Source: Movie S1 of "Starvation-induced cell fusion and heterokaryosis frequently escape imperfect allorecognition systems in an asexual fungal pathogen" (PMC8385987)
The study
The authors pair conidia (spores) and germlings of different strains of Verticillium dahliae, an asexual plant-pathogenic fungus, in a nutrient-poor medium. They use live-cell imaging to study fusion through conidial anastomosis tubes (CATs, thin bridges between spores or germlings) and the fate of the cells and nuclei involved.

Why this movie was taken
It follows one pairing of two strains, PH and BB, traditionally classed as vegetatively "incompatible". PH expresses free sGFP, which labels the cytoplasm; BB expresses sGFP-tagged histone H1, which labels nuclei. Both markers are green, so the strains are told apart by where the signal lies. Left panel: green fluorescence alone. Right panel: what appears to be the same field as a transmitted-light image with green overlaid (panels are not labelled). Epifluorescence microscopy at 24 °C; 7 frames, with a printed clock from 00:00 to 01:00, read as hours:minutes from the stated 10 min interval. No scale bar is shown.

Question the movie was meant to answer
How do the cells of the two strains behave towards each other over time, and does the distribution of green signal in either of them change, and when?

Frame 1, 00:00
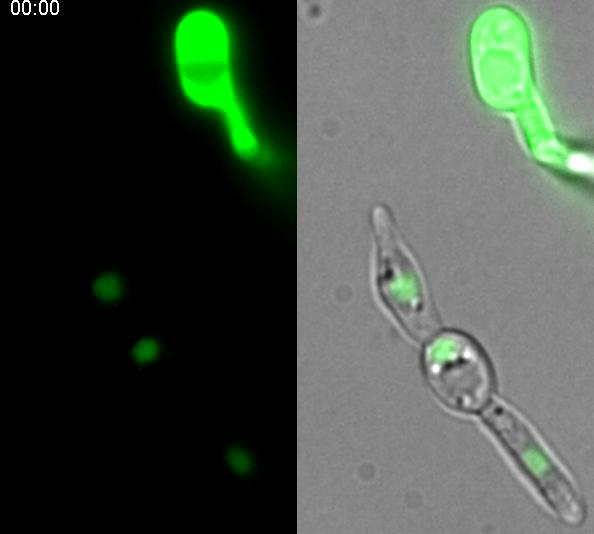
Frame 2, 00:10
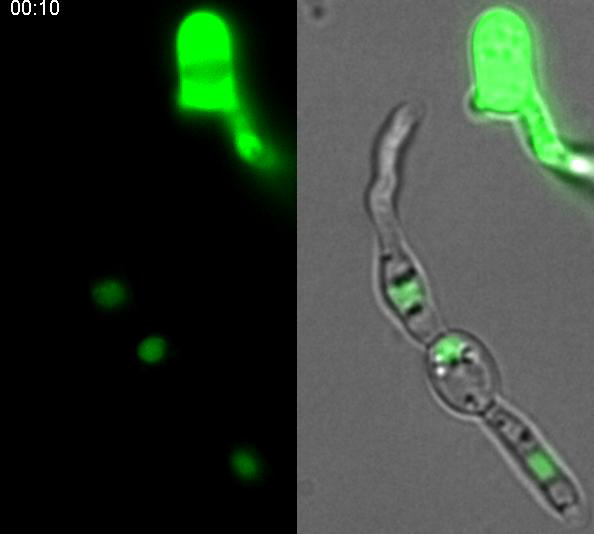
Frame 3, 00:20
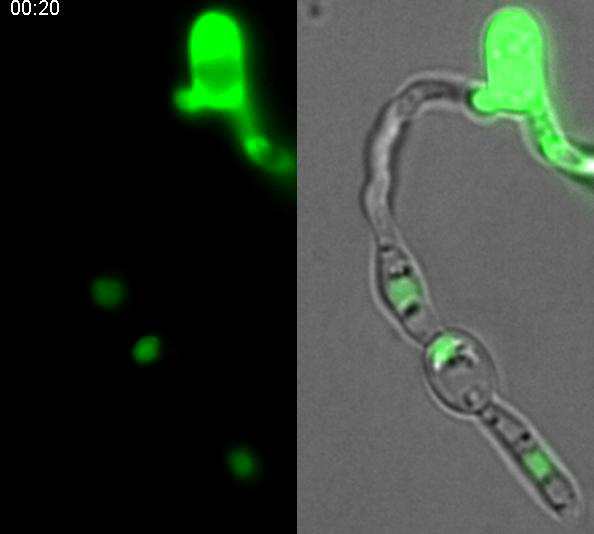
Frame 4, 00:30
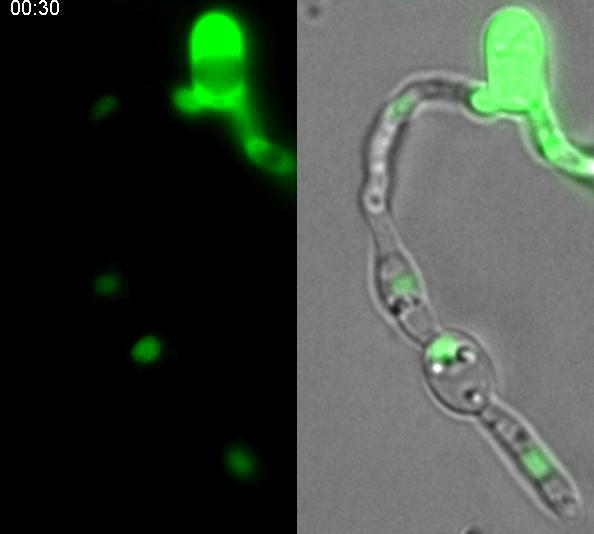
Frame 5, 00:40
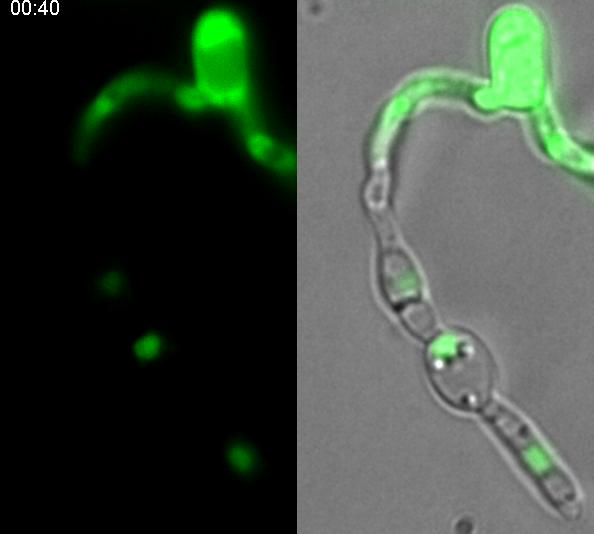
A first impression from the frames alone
A nuclear division probably occurs between contact and cytoplasmic mixing, putting one daughter in the CAT. Seen: BB has three H1-sGFP nuclei at 00:20 and four at 00:30. The new one lies far along the tube, and the leading-compartment nucleus is smaller and dimmer than before. The tube already touches PH, but no sGFP has entered. Inference: the leading nucleus divided and one daughter travelled quickly toward the junction. Earlier notes cite work in which nuclei did not divide between homing and fusion in other pairings. Contact may release a mitotic arrest, or the tube may simply have reached a length that triggers division. Either would link fusion to the cell cycle and to the septum position.

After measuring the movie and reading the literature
A nucleus divides before two fungi mix contents
In one filmed pairing of two strains of a plant-disease fungus, a nucleus in one partner very probably split in two after the cells touched but before their contents visibly mixed, leaving one half in the connecting tube and one behind, on opposite sides of a barrier to flow.

What cannot be tested comes first: these files hold one pairing with this sequence and no tube that fails to meet a partner, so the cause of the division is open.

Verticillium dahliae keeps one nucleus per compartment. The published order is contact, a burst of cytoplasm, and only later, in some pairings, a division whose daughter crosses the bridge. In this PH x BB pairing the order differs (n = 1).

BB starts with three labelled nuclei. Its tip touches PH between 00:10 and 00:20. At 00:30 a fourth compact nucleus lies far up the tube. In that step the leading nucleus falls to 0.52 of its signal and 0.55 of its area, and the pair holds 92% of the parent. In steps without division the other two nuclei vary by 0.73-1.49 in signal and 0.83-1.18 in area, so the drop is outside their range, but the exact 92% should not be trusted. Also against a clean reading, the leading nucleus dims further and then returns to 86% of the parent by 01:00. Its area stays small, and a daughter in Movie S3 brightens similarly. Visible divisions in S3 and S4 give sums of 74% and 119%. Division is the best reading, though no spindle was filmed.

It precedes visible mixing. The gap to PH reads 2-5/255 at 00:30 and 63-110 at 00:40. The sGFP then stops at a fixed point between the daughters until 01:00. A septum or plugged pore is inferred. In Movie S2, the same strain pair, incoming sGFP stops at a stained septum. If so, the partner's cytoplasm here reached only the newly nucleated tip compartment.

The source paper uses this movie as an example of mixing without migration, and the text, figures and tables that I read do not mention the division. The group's earlier paper says that nuclei never divide from homing to fusion in 204 events of other strains. This one event is an apparent exception, unless membranes had already merged behind a plug. Division at or after CAT fusion is known in Fusarium and Colletotrichum.

So the observation is confirmed and division well supported. Release of an arrest by contact is not: BB had already divided to reach three nuclei, the tube may simply have been due to divide, and S2 shows no division before mixing (0 of 1). It is a timing exception to a known process, of modest interest.

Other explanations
1. A nucleus came into focus or arrived from elsewhere. For: one displayed plane; undivided nuclei swing 0.73-1.49 in sum. Against: tube empty in three frames, leading nucleus halves in the same step, other two stay in place, transmitted sharpness unchanged, hardware autofocus. About 4%.
2. PH sGFP leaked in and collected in an organelle or unlabelled nucleus. Against: near-empty gap to the junction at 00:30; does not explain the halving. About 2%.
3. Nuclear fragment or early degradation. Against: two compact bodies of similar signal, and the one left behind persists and brightens to 01:00. About 2%.
4. Division real, but membranes had already merged with the pore plugged. For: 10 min steps; contact is not merger. Against: sGFP fills the tube within one frame, and the group reports a sudden burst 20-30 min after contact. About 5-10%; it would remove the conflict with the earlier paper.
5. Contact released a mitotic arrest. For: division within 20 min of contact; earlier paper reports none from homing to fusion. Against: BB was already trinucleate, so it had divided before; the tube had just reached full length; S2 shows none. Untested. About 10%.

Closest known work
Nearest: PMC8139932 (opened), same fungus and group. Homing to fusion lasts 20-180 min "during which nuclei of the interacting cells never divide" (204 events, Ls.17 and Cf.38). Division precedes migration, 0.5-2 h after dikaryon formation. sGFP bursts across 20-30 min after contact; CAT septa restrict flow. Same: division, daughter in CAT, septum, contact-to-flow delay. Left as new: one event, in an untested incompatible pair, where the division comes before visible flow and no transfer is seen.
PMC5937734 (opened), Fusarium oxysporum: mitosis common during CAT fusion, daughter crosses; fusion already established.
PMC3271119 (opened), Colletotrichum lindemuthianum: incompatible conidial fusion typically followed by mitosis, 2 h or more after.
PMC4383479 (opened), Epichloe: no such division in the passages read.
PMC2918927 (Neurospora nuclear dynamics): not available, so prior report there is not excluded.

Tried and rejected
Exposure change or bleaching (other nuclei do not fall in that step); drift (a few px); hidden earlier nucleus (tube reads 0 at gain 4 and on a 0-30 scale, checks, black level clipped); leaked sGFP as the spot; focus, by sharpness and null ratios, weakened but not fully excluded. A count of the S2 nucleus failed through PH glow and wall stain and was replaced by eye. Searches found no paper reporting division between contact and mixing; only titles and openings were screened.

